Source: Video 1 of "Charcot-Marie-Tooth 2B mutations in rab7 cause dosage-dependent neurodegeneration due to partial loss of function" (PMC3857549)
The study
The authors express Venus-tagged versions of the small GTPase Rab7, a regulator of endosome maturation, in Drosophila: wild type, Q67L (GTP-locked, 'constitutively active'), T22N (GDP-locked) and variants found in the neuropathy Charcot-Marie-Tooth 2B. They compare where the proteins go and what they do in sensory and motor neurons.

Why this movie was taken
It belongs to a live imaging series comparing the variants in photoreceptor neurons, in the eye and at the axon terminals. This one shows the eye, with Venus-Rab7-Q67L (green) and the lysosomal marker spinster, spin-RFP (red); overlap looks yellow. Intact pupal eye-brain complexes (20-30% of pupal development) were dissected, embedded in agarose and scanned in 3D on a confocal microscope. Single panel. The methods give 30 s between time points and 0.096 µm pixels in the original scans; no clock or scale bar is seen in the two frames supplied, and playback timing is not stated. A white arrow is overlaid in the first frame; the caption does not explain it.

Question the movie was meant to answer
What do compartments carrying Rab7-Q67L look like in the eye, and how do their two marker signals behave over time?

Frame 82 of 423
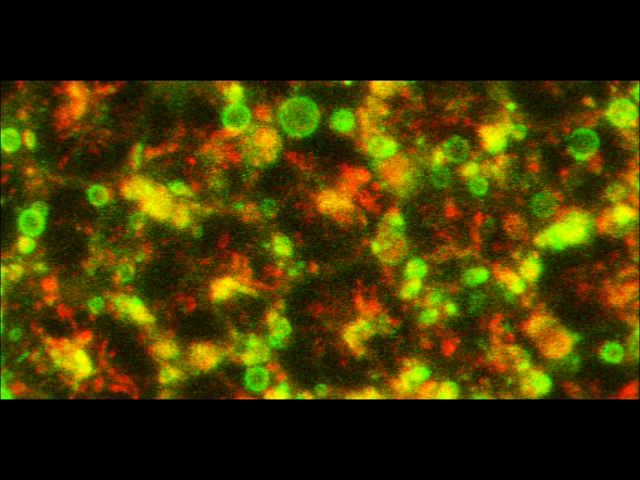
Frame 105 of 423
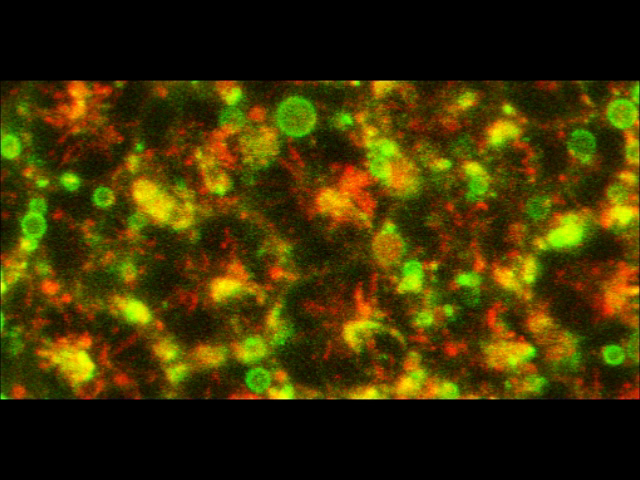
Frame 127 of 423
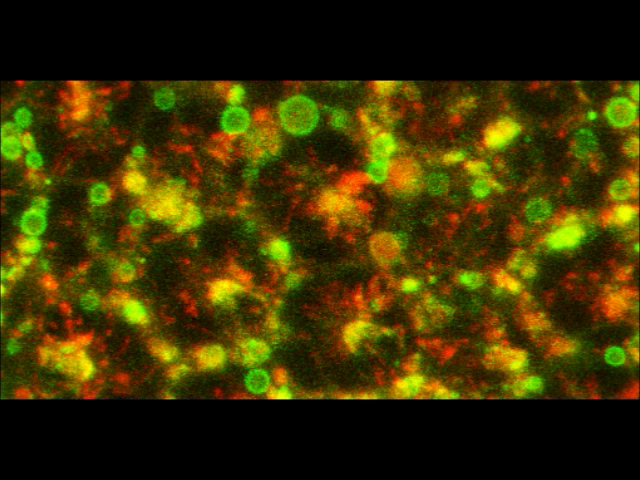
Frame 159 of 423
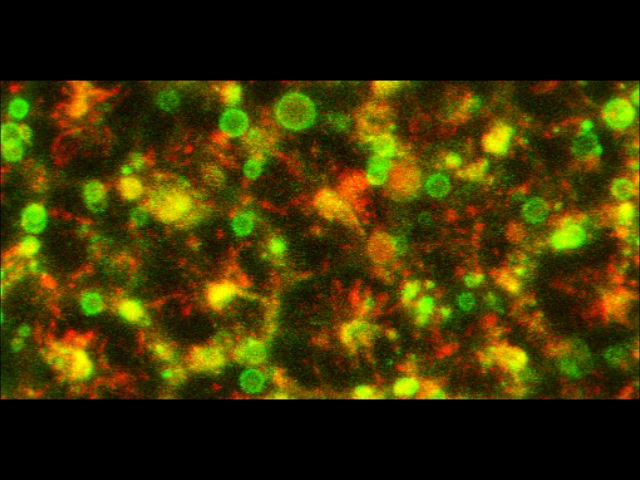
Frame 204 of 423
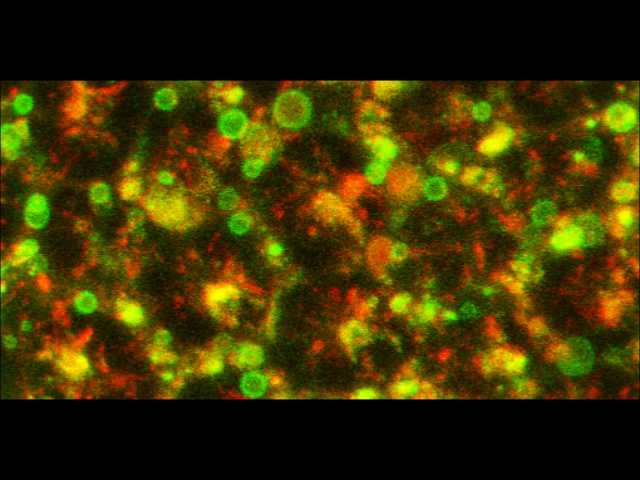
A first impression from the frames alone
GTP-locked Rab7 disappears from two compartments as they become spin-RFP-rich. Seen: the first compartment loses its distinct Venus-Rab7-Q67L rim between about frames 64 and 136. The large ring keeps its rim to about 200 and has almost none by 352. Spin-RFP rises in both while nearby rings stay Rab7-bright. Established: Q67L hydrolyses GTP poorly and should resist extraction from membranes. Inference: Rab7 can leave, or be destroyed, at conversion without normal GTP hydrolysis, through vesicle export, local degradation, residual cycling or loss of membrane affinity. Opposite changes in the two markers on a sharply outlined object argue against bleaching or focal drift as the whole cause.

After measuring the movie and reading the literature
GTP-locked Rab7 fades from one converting endosome
In one fly eye movie, a form of the endosome protein Rab7 that is meant to be stuck "on" faded from the rim of one large compartment, and less cleanly from a second, while a lysosome marker filled them; the original paper already shows and counts this green-to-red conversion, but the passages read do not ask how a locked Rab7 could leave.

The test that would settle this, Venus integrated over the whole compartment, could not be run: the movie shows one plane. With that limit, the observation holds in 2 of 2 arrowed compartments of one movie, cleanly in one.

Rab7 marks late endosomes. Q67L hydrolyses GTP poorly, and because the extraction factor GDI takes only GDP-bound Rab, it is expected to stay on membranes. After removing repeated frames, 86 distinct images remain. On the large ring, rim Venus fell about 72% and in-plane integrated Venus 67% by t72, while lumenal spin-RFP rose from about 20 to 157 and the green radius stayed at 19-20 px. Central green also fell, the opposite of a tangential cut through an intact rim. None of six comparison rings lost Venus, which argues against bleaching; they were chosen as visible rings and cannot say how often rings fade. Red led or coincided: half-gain t50, half-loss t55. After t74 both markers fade together as focus is lost. The first arrowed ring behaves similarly but starts partly red beside a green neighbour.

Some results weaken the link. One comparison ring gained red and kept its Venus. In the wild-type movie a ring lost green without clear red gain, amid bleaching and focus change. V162M could not be tested.

The best explanation is conversion of a Q67L endosome to a spin-RFP-rich compartment with loss of Rab7 from its surface. A second lysosome sliding in front is unlikely: red grows inside the same circle and cannot erase green.

The event is not new. The source paper follows the first arrowed compartment in Fig. 5E and plots Q67L conversion, about equal to wild type, in Fig. 5I. The passages read do not ask how a GTP-locked Rab7 leaves. Later HeLa work states that Q67L "cannot be released from membranes" and finds it retained on SKIP-positive vesicles. The movie is in tension with a strict reading of that, which is its remaining interest.

Mechanism is untested. Q67L may cycle slowly, with supply cut when Mon1-Ccz1 leaves, or be ubiquitinated, exported or degraded. Independence from hydrolysis is not shown.

Speed is uncertain: Fig. 5E panels labelled 30 s apart sit about four movie steps apart, against 30 s per step in Methods, so the loss took about 21 or about 5 min.

Decisive test: volume-integrated Venus and photoconversion on single Q67L rings in a rab7-null background.

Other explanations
BLEACHING: rejected as main cause. 0 of 6 comparison rings fade and red rises; the rings were chosen as visible ones, but bleaching would hit them too.

FOCAL DRIFT: unlikely as main cause for t0-t72 (about 8%): green radius is constant and central green falls. Accepted after about t74. The deciding volume test could not be run.

A SECOND RED LYSOSOME SLIDING IN FRONT: about 5%. Red fills the same circle gradually, and an overlying object would not remove green. A small neighbour touches the lower left at about frames 290-340 and could be a fusing partner, but red was already well up.

REPEATED FRAMES: present, removed before measurement.

VENUS QUENCHED BY ACID: about 7%; needs Rab7 to be internalised, because tagged Rab7 faces the cytosol (established knowledge plus inference).

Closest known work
NEAREST: PMC3857549 (source; passages and Fig. 5 opened). Same event, one of the two same compartments, and a population rate for Q67L. Left over: the large ring's measured time course and the unasked hydrolysis question.

PMC7073467 (2020, HeLa; opened). Same: Rab7 removed as late endosomes change identity. Differs: says Q67L "cannot be released from membranes", shows it retained on SKIP-positive vesicles by fixed colocalisation, and assigns removal to the GAP TBC1D15. The fly movie is in tension with a strict reading, but markers, compartments and cells differ.

PMC9319455 (passage opened). Q67L is ubiquitinated by RNF167 more than wild type; no live loss in the passage read.

PMC6176412, review (passages opened). GDI takes only GDP-bound Rab; Mon1-Ccz1 leaves lysosomes.

PMC10978497 (opened; searching for Q68L and GTP-locked found nothing).

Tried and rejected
- Loose automatic tracking of many seed rings jumped between objects; those traces were discarded, so rings that may have faded among them are uncounted. Six were taken with a tighter search and checked by montage.
- WT speed comparison. Arrowed WT ring falls 160 to 111 (t30) to 19 (t60), with lumen red fluctuating rather than rising steadily (88, 24, 90, 55). Another falls 141 to 46 with no clear red gain. Two large rings fall about 22%, close to field bleaching (green mean 57.7 to 44.3, red 57.4 to 40.0). So green loss without red gain does occur in WT, and WT loss does not look instantaneous; no claim that Q67L is slower.
- V162M: too diffuse for ring tracking.
- Third Q67L candidate, disc near (405,182): lumen red 121 to about 140-150, rim green 78 to about 55. Already red; not counted.
- T22N not opened; the paper says it marks no compartments.

